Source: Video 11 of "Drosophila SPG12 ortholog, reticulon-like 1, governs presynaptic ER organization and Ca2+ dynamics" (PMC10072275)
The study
The authors remove Rtnl1, an ER-shaping protein related to human RTN2 (mutated in a hereditary spastic paraplegia), and examine ER organization and calcium in different compartments of motor nerve terminals in dissected third-instar larvae.

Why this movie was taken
It is one of a set recording ER calcium while the cut motor nerve is stimulated electrically. This larva is a homozygous Rtnl1[18] mutant; a separate movie shows the wild type. The terminal is a Type Ib neuromuscular junction on muscle 1. Green: ER-GCaMP6-210, a sensor inside the ER lumen, brighter when ER calcium rises. Magenta: tdTom::Sec61β, an ER membrane marker. Stimulation is at 40 Hz, and its period is marked "STIM" in the frame. Single panel, widefield, 10 frames per second; the printed clock runs from 00:00 to 00:39 (seconds). Scale bar 10 µm. This is a brightened copy of Video 10, so its brightness should not be compared with other movies.

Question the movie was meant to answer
Does the ER lumen calcium signal in this mutant terminal change around nerve stimulation, and if so in which direction, when, where and for how long?

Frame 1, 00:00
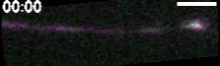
This motor neuron terminal on muscle 1 is at rest: its nerve is cut, so no commands arrive from the central nervous system, and no stimulus is marked yet. The axon's ER normally runs as one continuous network into the presynaptic arbor, where it can act as a calcium store, although Rtnl1 loss elsewhere in fly motor axons causes mild gaps in it (PMC5576921). Normally, action potentials open voltage-gated channels, calcium enters and triggers glutamate release, and SERCA pumps move some of it into the ER; ryanodine or IP3 receptors can let it out again. In other fly terminals lumenal calcium usually rises during repetitive firing, though about 10% of nerves show a small, sharp fall instead or as well (PMC7438849). The 40 Hz train will test whether this store fills, empties or stays flat without Rtnl1, which helps curve ER tubules.

Before stimulation, Sec61β marks ER along the thin process, weak and patchy in places, and most concentrated in a swelling at one end, probably a bouton, perhaps the terminal one. ER-GCaMP is also strongest there, with a fainter patch in the neighbouring stretch, while elsewhere the membrane marker dominates. Because both markers peak in the swelling, its brightness probably reflects more ER, or more in focus, and need not mean a higher calcium concentration. The gaps could be sparse ER or membrane out of focus, so this frame alone cannot attribute them to the mutation. It provides the resting baseline.

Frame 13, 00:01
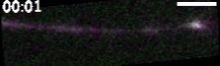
The terminal is still at rest, and nothing here shows calcium leaving or entering its ER over this first second. No stimulus is marked. Both markers in the bouton-like swelling dim together by a few per cent while their ratio hardly moves, which fits early bleaching or a slight focus change better than loss of lumenal calcium. That leaves a store in which SERCA uptake probably balances passive leak, although a steady ratio cannot show how fast either runs.

Along the thin process, Sec61β and ER-GCaMP patches brighten and fade from one moment to the next without spreading or persisting. This is too erratic to read as ER remodelling or local calcium release, and is best put down to noise in a dim, brightened recording. The weak stretch just before the swelling stays weak throughout, so it is a steady feature of this view, from either sparse or out-of-focus ER. A real response to the train will have to outlast this flicker and change ER-GCaMP relative to Sec61β.

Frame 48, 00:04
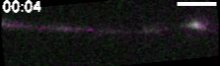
The terminal is still unstimulated, and its ER calcium store shows no separate change through these three seconds. ER-GCaMP in the bouton-like swelling drifts down by several per cent, and Sec61β dims alongside it by a similar proportion, so bleaching or a slow focus drift explains this better than calcium leaving the lumen. The neighbouring stretch fluctuates without a clear trend. The steady balance between the markers gives no sign of progressive store loss in this mutant at rest, though the recording could miss a small or slow leak.

One correction to the earlier note: not every patch along the process is fleeting, because a small Sec61β spot midway along it stays in the same place throughout the interval. It is probably a local accumulation of ER membrane. ER-GCaMP is weak there, which could mean less sensor or less lumenal calcium; these images cannot separate the two.

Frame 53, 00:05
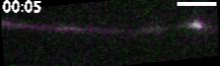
The terminal is still at rest, with no stimulus marked, and its ER calcium store shows no directional change over this half second. ER-GCaMP in the bouton-like swelling stays near the slightly lower level it reached by 00:04, and Sec61β is lower too. Because the two markers keep the same proportion, the dimming since the start points to bleaching or focus and not to calcium leaving the lumen. The neighbouring stretch keeps its faint signal without a trend.

The Sec61β spot midway along the process flickers in strength but keeps its place and its average contrast with the membrane beside it, which supports a small, stable concentration of ER. Nearer the far end of the process, Sec61β patches merge into a more even line, but they vary this much from moment to moment, so this is not evidence of ER tubules joining. With about five seconds of steady marker balance, the resting reference for the coming train is reasonably secure.

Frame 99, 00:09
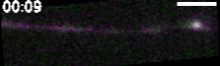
The terminal is still at rest, with no stimulus marked, and its ER calcium store shows no lasting rise or fall over these four seconds. ER-GCaMP in the bouton-like swelling has levelled off, and the neighbouring stretch keeps a faint, fluctuating signal. The swelling looks more compact at the end, but only at the last moment, so this is probably flicker or a slight focus change and not ER retracting or losing calcium. Since the start, ER-GCaMP in the swelling has dimmed by about 10% and Sec61β by about 7%, mostly in the first five seconds, while their ratio has barely changed. This makes a large resting leak or spontaneous filling unlikely without Rtnl1, though a small, slow drift could still be hidden.

Sec61β keeps marking the same spot about midway along the process, just before the membrane signal weakens. Its persistence fits a stable local concentration of ER, though it could also be where the process lies in best focus.

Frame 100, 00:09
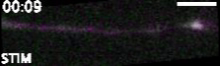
The 40 Hz train has just begun, and the terminal's ER calcium store shows no clear response yet. ER-GCaMP in the bouton-like swelling stays near its resting level as the stimulus mark appears. The swelling again looks broader toward the neighbouring stretch, which supports reading its compact shape a moment ago as flicker or focus. ER-GCaMP looks slightly stronger relative to Sec61β at the far end of the process, but this is no larger than earlier fluctuations and does not yet count as filling.

Pulses at 40 Hz come every 25 ms, so the nerve has probably carried only a few action potentials. If they reach the terminal, calcium should enter the cytosol within milliseconds, but SERCA must pump enough of it into the ER to shift a low-affinity lumenal sensor, so a lag would be expected. The absence of an immediate drop also gives no sign of rapid, large-scale ER release, though a small one could be hidden.

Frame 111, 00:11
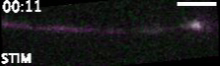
About 0.7 seconds and some 30 pulses into the train, ER-GCaMP along the thin process begins to fall, the opposite of the filling usually seen in fly terminals. It averages about 13% below its pre-stimulus level over the last half second, while Sec61β falls only about 2%, so the change is in the lumenal sensor and not a loss of ER from focus. The stretch beyond the midway spot drops most, and the neighbouring stretch and far end of the process take part. The bouton-like swelling lags slightly, at about 8% down by 00:11.

A fall like this would result if ryanodine or IP3 receptors released calcium faster than SERCA returned it. It could also be acid dimming the sensor: firing acidifies the cytosol of fly motor boutons by about 0.1 pH unit (PMC4282566), and the ER lumen may follow. The timing suggests that the stimulus is affecting this terminal, although neither cytosolic calcium nor muscle response is recorded. The slightly earlier start along the process may be noise in a dim signal.

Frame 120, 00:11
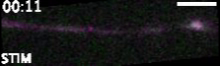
During the second half of the train the store signal falls in the bouton-like swelling too. ER-GCaMP there drops quickly to about 12% below its pre-stimulus level and stays low to about two seconds, or roughly 80 pulses, while Sec61β loses only about 3%. The process and the neighbouring stretch remain about 10% down. The fall is therefore shared along the visible arbor and outlasts the moment-to-moment flicker. The terminal keeps its place, so a sideways shift does not explain it, and a focus change should have dimmed both markers alike.

Net calcium release from the ER, or SERCA uptake too weak to match it, would lower lumenal calcium this way; a pH effect on the sensor remains possible. No filling accompanies the drive. The Sec61β spot midway along the process holds its position and brightness, so the ER there is not visibly rearranging while the sensor dims nearby.

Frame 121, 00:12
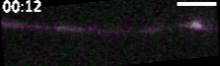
The 40 Hz train has ended, since the stimulus mark is gone by 00:12, and the terminal's ER calcium signal is still depressed. ER-GCaMP in the bouton-like swelling is about 17% below its pre-stimulus level at this moment, against about 2% for Sec61β, and the neighbouring stretch is also low. There is no sign of filling at the end of two seconds of drive.

In other fly terminals the usual response is a slow lumenal rise, but about 10% of nerves show small, sharp decreases, more often in the axon than at the junction, followed by quick return or by a slow increase (PMC7438849). This terminal matches that less common pattern so far. If release channels opened during the train, they should close as cytosolic calcium falls, leaving SERCA to refill the lumen; the speed of recovery will show how readily it can. The midway Sec61β spot persists.

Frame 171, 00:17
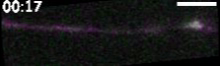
Over the five seconds after the train, the terminal's ER recovers from the stimulus-linked fall. ER-GCaMP in the bouton-like swelling stays about 12% below its pre-stimulus level until about 00:13, then climbs to about 4% below by 00:17. Measured against Sec61β, which has also dimmed by about 4%, it is back to its resting balance by about 00:15, some three to four seconds after stimulation stopped. What looks like a gain from 00:14 is thus mainly refilling from a low point, and the lumen has not clearly gone above where it began.

The neighbouring stretch recovers as well, while the rest of the process is slower and still below its resting level at 00:17. SERCA pumping residual cytosolic calcium back into the lumen would restore the signal over seconds. Recovery from acidification would look similar, so the sensor alone cannot say which. Recovery is not seen spreading from any one site.

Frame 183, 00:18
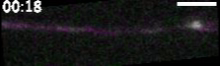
About six seconds after the train, the bouton-like swelling has its ER calcium signal close to the resting level. ER-GCaMP there is within about 2% of its pre-stimulus value and slightly strong relative to Sec61β, which is about 4% down. That is too small a difference to count as filling beyond the starting point. It fits a lumen in which SERCA uptake has largely made good what was lost during the train, with leak and uptake again near balance.

Along the process and in the neighbouring stretch, ER-GCaMP is still about 7% below its pre-stimulus level and Sec61β about 2 to 5% below, so recovery there looks incomplete. The ER of the swelling may refill faster, perhaps because it holds more pumps or takes up more residual calcium, but the process signal is dim and this difference is only suggestive.

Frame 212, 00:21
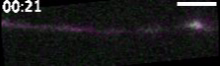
Up to about nine seconds after the train, the terminal's ER calcium signal sits near its resting balance. ER-GCaMP in the bouton-like swelling averages 3 to 4% below its pre-stimulus level, with Sec61β about 5% down as well, so the remaining shortfall is shared by both markers and probably reflects bleaching or focus. The slight dimming at 00:21 is within the flicker and does not show renewed release.

The process, which lagged in the last interval, has now largely caught up: ER-GCaMP there and in the neighbouring stretch is within about 2% of its earlier level. The whole visible arbor has therefore recovered from the fall during stimulation, as expected if SERCA refills the lumen along its length. No rise or fall travels through the ER, and the response leaves no visible local site of lasting depletion.

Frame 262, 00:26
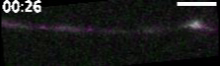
By about 14 seconds after the train, ER-GCaMP in the bouton-like swelling is fully back at its pre-stimulus level. Sec61β remains about 4% lower, so the sensor has edged a few per cent ahead of the membrane marker. The dip at 00:21 did not continue. If the earlier fall was calcium leaving the lumen, SERCA has now replaced it, which takes several times longer than the two-second train.

The process and the neighbouring stretch show the same pattern: ER-GCaMP is back to its earlier level and Sec61β about 4 to 6% below. A slight filling beyond rest is possible, but bleaching of tdTomato would shift the balance the same way, and because ER-GCaMP itself has not risen above its resting level, filling is not shown. The midway Sec61β spot stays in place, further supporting a stable ER accumulation.

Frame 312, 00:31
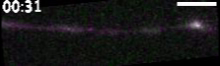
Between about 15 and 19 seconds after the train, ER-GCaMP in the bouton-like swelling climbs a little above its pre-stimulus level, by roughly 4% on average and by about 6% from 00:28. Sec61β there also brightens by about 4% from 00:26, so better focus probably accounts for part of this. ER-GCaMP nevertheless stays about 4% ahead of its resting balance with Sec61β, which leaves room for a small further gain in lumenal calcium if SERCA uptake continues to exceed leak. Swings from one moment to the next remain larger than this and carry no meaning on their own.

Along the process, where Sec61β does not brighten, ER-GCaMP is about 2% above its pre-stimulus level and about 5% ahead in balance. That weakens focus as the whole explanation, although tdTomato bleaching could still contribute. The change is shared along the arbor and does not spread from the swelling.

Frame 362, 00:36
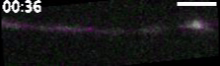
The terminal's ER-GCaMP signal continues a slow rise up to about 24 seconds after the train. In the bouton-like swelling it averages about 7% above its pre-stimulus level while Sec61β is about 1% below, and along the process it is about 4% above while Sec61β is about 6% below. The slight dimming of the swelling's core at 00:36 is one moment within the flicker.

Because ER-GCaMP itself has risen in several compartments, bleaching of the membrane marker cannot be the whole cause. A slow overfilling would fit SERCA uptake that still outpaces leak, perhaps helped by calcium entry triggered by the earlier store loss. Slow changes in the sensor or focus could also contribute, since ER-GCaMP was brighter still in the first second. The neighbouring stretch follows the same trend, so no single site drives it. The midway Sec61β spot stays in place, as expected of a stable ER accumulation.

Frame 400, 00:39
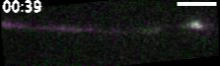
The terminal's ER-GCaMP signal ends the recording, about 27 seconds after the train, modestly above its immediate pre-stimulus level. It is about 8% higher in the bouton-like swelling, with Sec61β unchanged, and about 6% higher along the process, with Sec61β about 5% lower. Relative to Sec61β, the sensor stands about 7 to 11% above its resting balance. The midway Sec61β spot is still present at the end.

Overall, this mutant terminal's store signal falls by about 12% during the train, recovers in the swelling within three to four seconds and in the process within about ten, and then drifts slightly upward. The fall fits net calcium release from the ER, with SERCA refilling afterwards, but a transient acid shift could also dim the sensor. The late rise is less secure as a calcium change, because slow focus, bleaching or sensor effects act on the same timescale. One mutant terminal cannot by itself attribute this to losing Rtnl1.

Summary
In this cut motor nerve terminal, action potentials should admit calcium, SERCA pumps should move some of it into the ER lumen, and leak or release channels should let it out again. ER-GCaMP reports the lumenal level, and Sec61β shows where the ER membrane lies. At rest (00:00 to 00:09), both markers dimmed together by roughly 7 to 10% in the bouton-like swelling and their balance held, so the store showed no sign of change. About 0.7 seconds into the two-second 40 Hz train, ER-GCaMP fell along the process and then in the swelling, to about 12% below its pre-stimulus level, while Sec61β fell only about 3%. After the train the signal stayed low for about a second and then recovered: against Sec61β, the swelling was back at its resting balance by about 00:15 and the process by about 00:20. From about 00:26 ER-GCaMP drifted slightly above its pre-stimulus level, ending about 6 to 8% up. The ER kept its overall layout throughout.

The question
Yes, the lumenal signal changes around stimulation, and the first change is downward. It begins within about a second of train onset (clock 00:10 to 00:11), is present in the swelling, the neighbouring stretch and the process, and lasts about four to five seconds in the swelling and up to about ten in the process. The membrane marker and the terminal's position barely change, so movement or focus is a poor explanation. Net calcium release or weak uptake would explain it. Stimulation also acidifies fly motor boutons by about 0.1 pH unit (PMC4282566), which could dim the sensor if the lumen follows. The small late rise is less certain, because bleaching, focus and slow sensor changes act on that timescale, and ER-GCaMP at the very start was about as bright. In the wild-type companion recording of a Type Ib terminal, the same sensor rises, by about 40% around the end of the train and about 70% later, so this mutant terminal lacks that filling. Percentages come from display-scaled movies, and one terminal of each genotype cannot establish an effect of Rtnl1.

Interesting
First, the direction is opposite to the wild-type companion. Sharp lumenal falls occur in about 10% of fly nerves (PMC7438849), so this could be that uncommon pattern and not the mutation; in that study a mutant lacking Rtnl1 and two REEP proteins showed larger rises. However, a companion recording from a mutant Type Is terminal also falls, by about 25%. I am confident of the fall here and unsure of its cause. Many larvae per genotype, blockers of ryanodine receptors and SERCA, and a lumenal pH sensor would test it.

Second, the process begins to fall at least as early as the swelling and recovers more slowly. ER release may occur along the whole arbor, with faster refilling where the bouton holds more ER or pumps. My confidence is low to moderate because the process is dim. Faster, brighter imaging of several boutons and the axon together would test the order.

Third, the late rise appears along the arbor after recovery. Store loss could trigger calcium entry and overfilling, but slow optical drift could imitate it. My confidence that it reflects calcium is low. Longer recordings, unstimulated controls and a calcium-insensitive lumenal marker would separate these.

